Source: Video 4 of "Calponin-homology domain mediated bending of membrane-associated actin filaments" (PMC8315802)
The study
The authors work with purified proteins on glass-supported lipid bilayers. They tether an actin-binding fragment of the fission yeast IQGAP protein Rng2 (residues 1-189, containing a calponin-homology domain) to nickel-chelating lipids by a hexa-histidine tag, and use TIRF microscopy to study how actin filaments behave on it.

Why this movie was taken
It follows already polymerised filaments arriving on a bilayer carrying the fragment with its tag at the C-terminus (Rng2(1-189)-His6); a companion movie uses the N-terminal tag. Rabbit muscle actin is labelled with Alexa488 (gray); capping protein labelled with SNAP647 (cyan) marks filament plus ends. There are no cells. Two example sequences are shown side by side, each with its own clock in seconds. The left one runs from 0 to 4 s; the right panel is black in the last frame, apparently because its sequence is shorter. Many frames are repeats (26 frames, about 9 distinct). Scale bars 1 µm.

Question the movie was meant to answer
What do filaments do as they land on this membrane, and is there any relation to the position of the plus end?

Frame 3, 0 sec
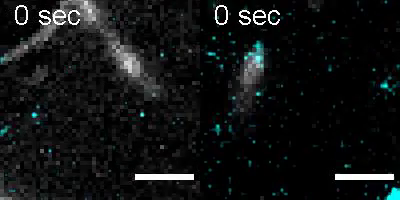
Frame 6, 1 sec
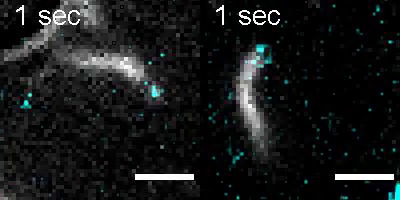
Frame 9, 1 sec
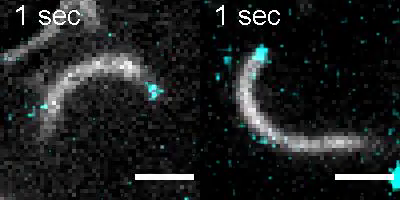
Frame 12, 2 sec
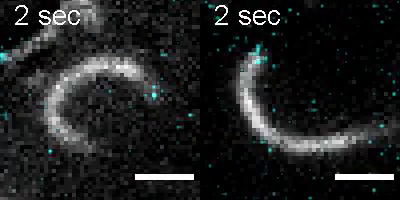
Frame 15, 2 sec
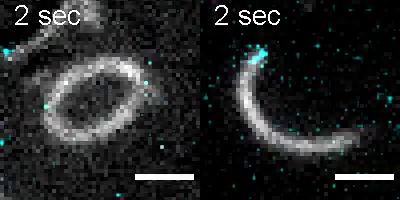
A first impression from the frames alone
Bending advances as a front: curved actin near the plus end stays put while only the newly captured end swings. Seen: from 1 to 2 s the capped end and the curved actin next to it keep their path, while only the outermost part moves sideways or appears already curved. A filament bent by global contraction or sliding tethers should change shape along its whole length. Inference: Rng2 zippers the filament down and locks in the bend locally, so curvature is written during capture. A complication is that the very first contacts (clock 0) are almost straight and bend only by the next distinct frame, so local bending may lag binding by a fraction of a second. That lag could be a measurable relaxation or binding-density threshold.

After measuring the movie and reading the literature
Actin filaments curl bit by bit while landing
In three traced actin filaments landing on a membrane coated with an IQGAP fragment, the part already settled kept nearly the same place while the last half micrometre or so, not yet fully down, swung sideways into a curve.

Untested first: Rng2 is unlabelled in this movie, no non-bending control exists as a movie, and images are about half a second apart. So the cause of bending, the binding state of the dim end, and any lag cannot be settled here.

What can be settled is how the filament moves. It could bend all at once along its bound length, or piece by piece as it lands. Repeated frames were removed, and both main-movie filaments were traced from the capped plus end. Because the traces used hand-placed waypoints, I repeated the measurement without retracing the later image; this version recovers known shifts correctly. Actin more than 0.8 µm behind the free tip moves 0.006-0.023 µm per interval, close to the 0.008-0.012 µm of a ring that has closed. The tip moves 0.11-0.28 µm in all four left-hand intervals and 0.26 µm in one of four on the right. The other right-hand intervals are at or near noise, and one apparent swing (frames 12 to 15) was a tracing effect. All five clear swings are counter-clockwise, but they come from only two filaments. The cap, where visible, is steady to about 0.05 µm. Bending the whole bound length at once, by even 0.3 per µm, would have moved it far more.

Video 2, with the other tag position, repeats the pattern in one filament over five of five intervals. It sweeps clockwise from its first-landed end, so the front probably follows landing and not the plus end; polarity there is unlabelled. Videos 5 and 6 are compatible by a coarse test only; Video 3 is unreadable.

Some measurements resist the word 'locked'. The left filament's first-landed part creeps about 0.04 µm inward over later frames, and curvature drifts upward in several left windows, though the static ring also scatters. Right-hand curvature near the cap is flat. The mobile zone is both dim and near the tip, so brightness and position cannot be separated. First contacts are straight and curved one image later; a straight segment not yet bound would look the same. The paper's labelled-Rng2 plot shows little enrichment under curved filaments before myosin, giving a density threshold no support.

The authors already state the main point: bending occurs locally, with landing, before full tethering, as a propagating curved trajectory. Figure 3A shows this same filament from frame 9 on. They do not plot displacement or arc-length curvature. What I add is a modest measurement on three filaments.

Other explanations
1. Bending of the whole bound length at once: a uniform curvature rise of 0.3 per µm would move the distal settled point by 0.12-0.79 µm in the 5 cases calculated; measured settled motion was 0.006-0.023 µm mean. A small residual tightening on the left (0.04 µm) remains allowed. As main cause about 3%.
2. Sliding along its own contour: invisible to sideways measurement; cap steady to about 0.05 µm where visible. Not testable in uncapped Video 2. About 5%.
3. Passive thermal wagging frozen by capture: the 5 clear main-movie swings were all counter-clockwise (5 of 5, but within 2 filaments, so not independent); paper counts 14/14 filaments. Wagging may assist; as sole cause about 7%.
4. Already curved filaments merely coming into view: straight first contacts and a sweeping tip in Video 2 argue against; parts of the right filament that first appear already curved fit it. About 5%.
5. Tracing artefact: shared hand waypoints could have hidden motion; a check without retracing, with known shifts recovered, gave the same result. Drift and repeats excluded.
6. Lag as a real relaxation or threshold against a straight segment in the TIRF field but not yet bound: not separable.

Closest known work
PMC8315802 (opened, source paper): nearest. States local bending during landing, propagation of a curved trajectory and fixed handedness. Left as new: only numbers from 3 filaments (still settled part, roughly 0.5 µm mobile end) and a small inward creep in one.
PMC9610768 (opened, passages): same Rng2 domain in solution, cooperative clusters alter helical pitch; cites the membrane rings; no landing kinetics in passages read.
PMC10111394 (opened, passages): review describing the source result; no curvature front in passages read.
PMC12867714 (not opened): myosin XI drives chiral curved paths; motor-driven.
PMC6566678 (not opened): attachment strength changes shape of FtsZ on lipid; different polymer.

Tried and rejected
Curvature in 0.4 µm bins: static ring varied by more than 1 per µm, so not used. Circle fits: mixed, several left windows drift upward; reported, not used as proof of a lock. First profile cross-correlation: failed its positive control (known shifts under-read, even as zero), so its near-zero settled shifts are discarded; replaced by the centroid version that passed. Right 12>15 tip swing withdrawn. My earlier statement that the tip moved inward in every interval is narrowed to 5 clear intervals of 8. Skeleton persistence for Videos 5 and 6 is coarse (77-100%). Left cap tracking after frame 12 failed (weak signal). Seven literature searches run, titles and abstracts of open papers only; no separate report of a curvature front for this protein.

